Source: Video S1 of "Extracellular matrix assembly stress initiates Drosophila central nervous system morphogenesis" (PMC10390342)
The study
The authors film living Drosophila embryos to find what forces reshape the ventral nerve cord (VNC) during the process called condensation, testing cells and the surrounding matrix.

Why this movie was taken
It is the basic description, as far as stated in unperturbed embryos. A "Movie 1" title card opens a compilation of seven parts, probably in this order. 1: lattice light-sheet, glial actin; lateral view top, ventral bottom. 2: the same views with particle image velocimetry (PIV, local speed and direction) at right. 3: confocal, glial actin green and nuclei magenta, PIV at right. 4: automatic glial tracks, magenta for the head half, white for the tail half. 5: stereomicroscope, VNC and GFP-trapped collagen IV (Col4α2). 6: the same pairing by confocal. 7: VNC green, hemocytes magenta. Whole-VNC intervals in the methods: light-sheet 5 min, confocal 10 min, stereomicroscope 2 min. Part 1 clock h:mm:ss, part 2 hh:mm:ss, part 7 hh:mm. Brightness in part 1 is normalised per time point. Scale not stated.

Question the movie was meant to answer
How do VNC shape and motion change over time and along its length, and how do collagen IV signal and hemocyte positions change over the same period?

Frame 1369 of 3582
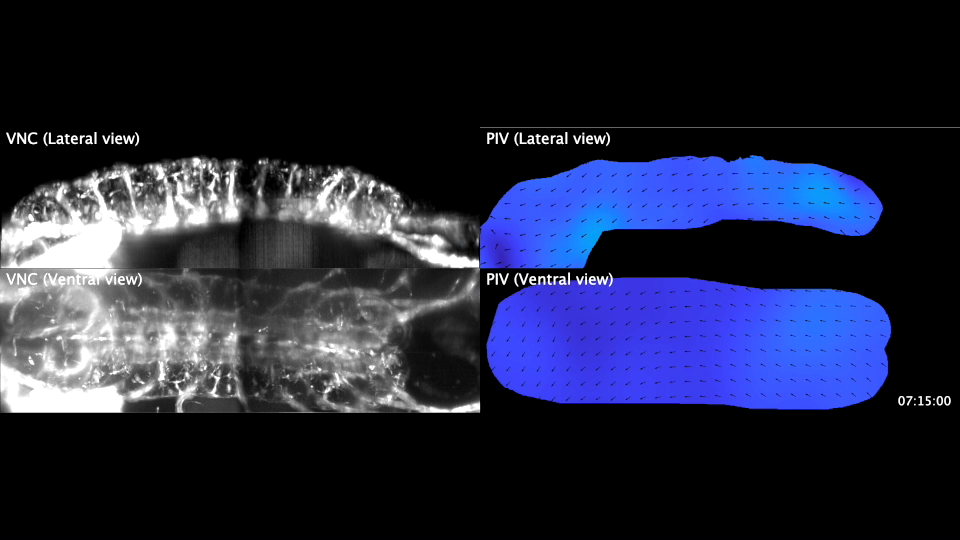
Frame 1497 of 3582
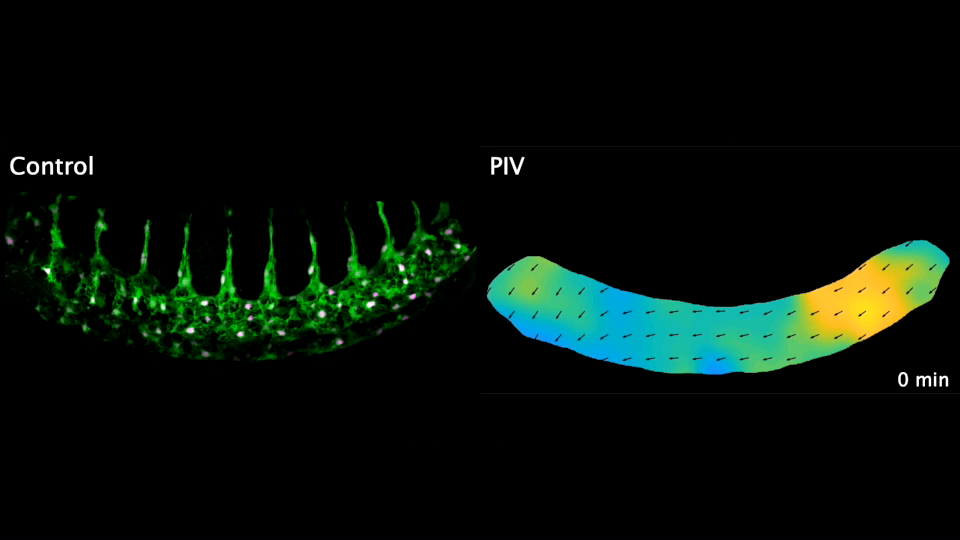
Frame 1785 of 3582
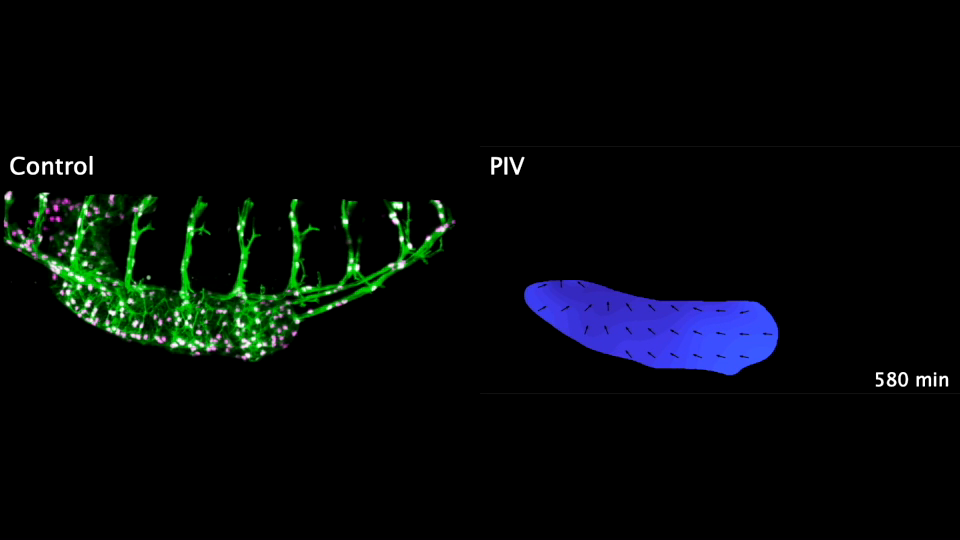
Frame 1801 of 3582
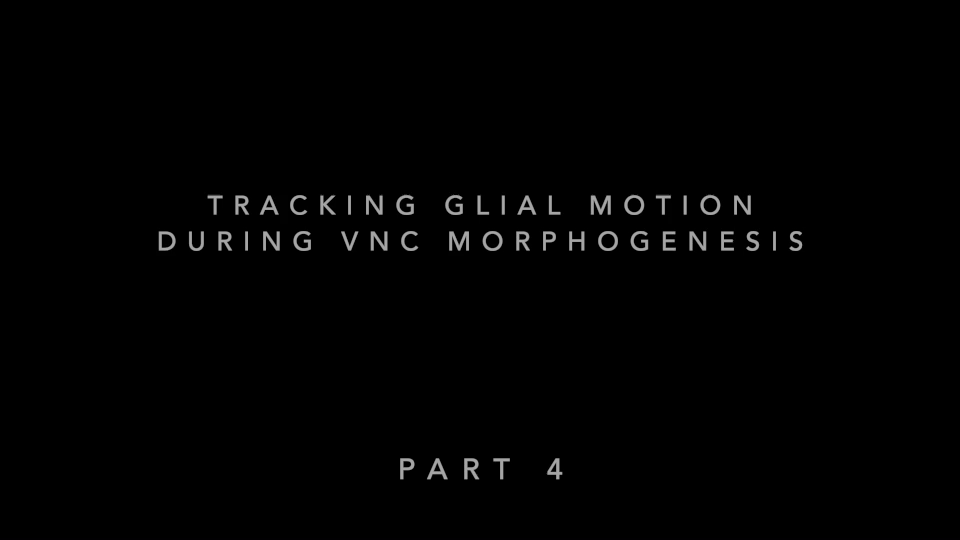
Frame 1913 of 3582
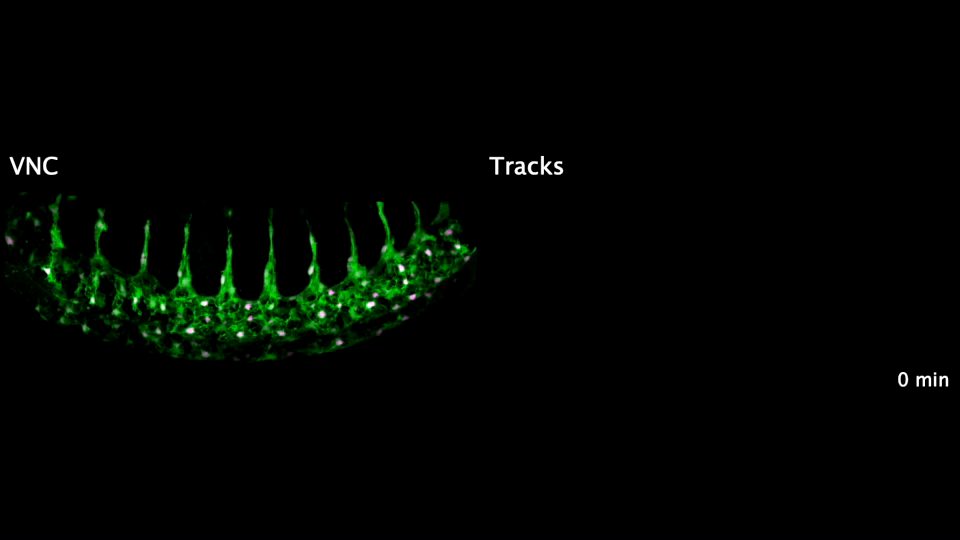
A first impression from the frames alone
Fast-phase speed changes steeply at mid-cord, suggesting a local compaction zone. Seen: at 80 min, speed rises from low to the top of the display over a narrow mid-cord stretch, and the tail half behind it looks nearly uniform. At 0 min the steep stretch lies further tailward, so it may move headward. The light-sheet cord also shows a step. Inference: shortening occurs where speed changes, so compaction could concentrate at a moving front while the tail is towed almost as a unit. Caveats: the tail colours may be clipped at the top of the scale, velocimetry smooths gradients, and the light-sheet step lies near the blank stitching block.

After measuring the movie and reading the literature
Fly nerve cord shortens unevenly along its length
In the one embryo measured in detail, the abrupt mid-cord jump in speed is largely made by a colour scale that tops out at 0.5 µm/min; re-measured, speed climbs over a wide stretch, the third quarter of the cord shortens about twice as fast as the head quarter, and no front moving towards the head is seen.

During its fast phase the fly nerve cord is reeled in from the tail. The first reader saw speed jump at mid-cord and suggested a narrow compaction zone, perhaps moving headward, with the tail towed behind.

Limits first. My main numbers come from one control embryo (9 intervals). The uneven shortening repeats only weakly in a second control (third quarter above first in 4 of 6 intervals). Light-sheet gradients could not be measured because matching fails near the stitching seam, and an early front before 40 min cannot be excluded. Tension and myosin were not tested.

The colour border is there, but its sharpness is mostly display. At 80 min 39% of the map is top-of-scale yellow; the scale ends at 0.5 µm/min while tracked tail glia average near 0.9. Measured afresh from the glial image, tissue behind the border moves faster still, 7.7-10.2 against 4.8-6.5 px/10 min through 130 min. The rise spans at least 0.36 of the cord in 9 of 9 intervals; an artificial step measured the same way spans 0.13.

Shortening is uneven in this embryo: 1.8, 2.8, 3.8 and 0.5 % per 10 min in quarters from the head, where a uniformly shortening copy of the same images reads 2.6-2.8 throughout. The head deficit, third-quarter excess and tail deficit each hold in 8 of 9 intervals. The tail value depends on window size, so towing is the least secure part. Followed as material, 10 of 10 segments shorten, mid ones to 0.62-0.71, the last to 0.90.

A headward front is not supported: the centre of the rise shows no trend (p 0.61, N 9), and the colour border retreats tailward after 80 min. Against my broad-ramp reading, the perlecan mutant has a narrow rise in 4 of 6 intervals, but its centre moves tailward. Hemocyte-less and Col4-mutant cords lack the pattern, one embryo each.

The paper already reports tail-to-head asymmetry and plots speed along the cord, tracks bleached stripes and argues against independently contracting elements. Its model colours displacement, not local strain. I found no local shortening profile, but that is only the slope of plotted data. Karkali 2022, cited for bidirectional, oscillatory condensation, could not be opened.

Verdict: in this embryo the abruptness is largely a display effect and no front is seen; the gradient is in the paper; a modest third-quarter peak in shortening remains, needing more embryos.

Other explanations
1. Narrow compaction zone moving headward. Main embryo: no narrow step in 9 of 9 intervals, no trend in centre (p 0.61), 10 of 10 segments shorten. Partly for narrowness: perlecan widths 0.19-0.31 in 4 of 6, but there the centre moves TAILWARD (.38 to .64, rho 0.94, N 6). A headward front before 40 min is not excluded. About 7%.
2. Uniform shortening: the linear null gives 2.6-2.8 in all quarters against 1.8, 2.8, 3.8, 0.5. About 15% for the main embryo; not excluded in the second control.
3. Projection or edge-matching artefact at the tail: negative tail values in mmc3 (-3.8, -4.3 %/10 min) occur while cords do not lengthen, so edge error is real there. About 40% for the low tail quarter alone.
4. Authors' smoothing (sigma 10 µm, 40 min) broadens a step rather than making one; not the cause.
5. Light-sheet step made by the stitching seam: undecided.

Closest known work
PMC10390342 (opened, source): nearest. Same movie, same tail-weighted speed plotted along the cord against time. Left over: the local shortening profile (third quarter about twice the head quarter, one embryo), which is the slope of what S1A/B already plot.
PMC9905486 (opened, Karkali 2023): calls condensation 'bidirectional and oscillatory', citing Karkali 2022; no equivalent profile in the passages read.
Karkali 2022 Dev Cell: not found in the open search, not opened; likeliest place for a strain map, so novelty is not established.

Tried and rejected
Nerve-root kymograph: roots lean and merge, identities ambiguous. Light-sheet matching: fails near the seam. 0-10 min interval: incoherent. Tail-tip strain in mmc3: edge error, not used. Direction counts as evidence: dropped, the linear null gives 9 of 9 too; sizes used instead. First-draft claim that broad ramps repeat cleanly in 2 of 2 embryos: narrowed, perlecan is narrow and the second control weak. Headward front from colour borders: contour effect (inference).

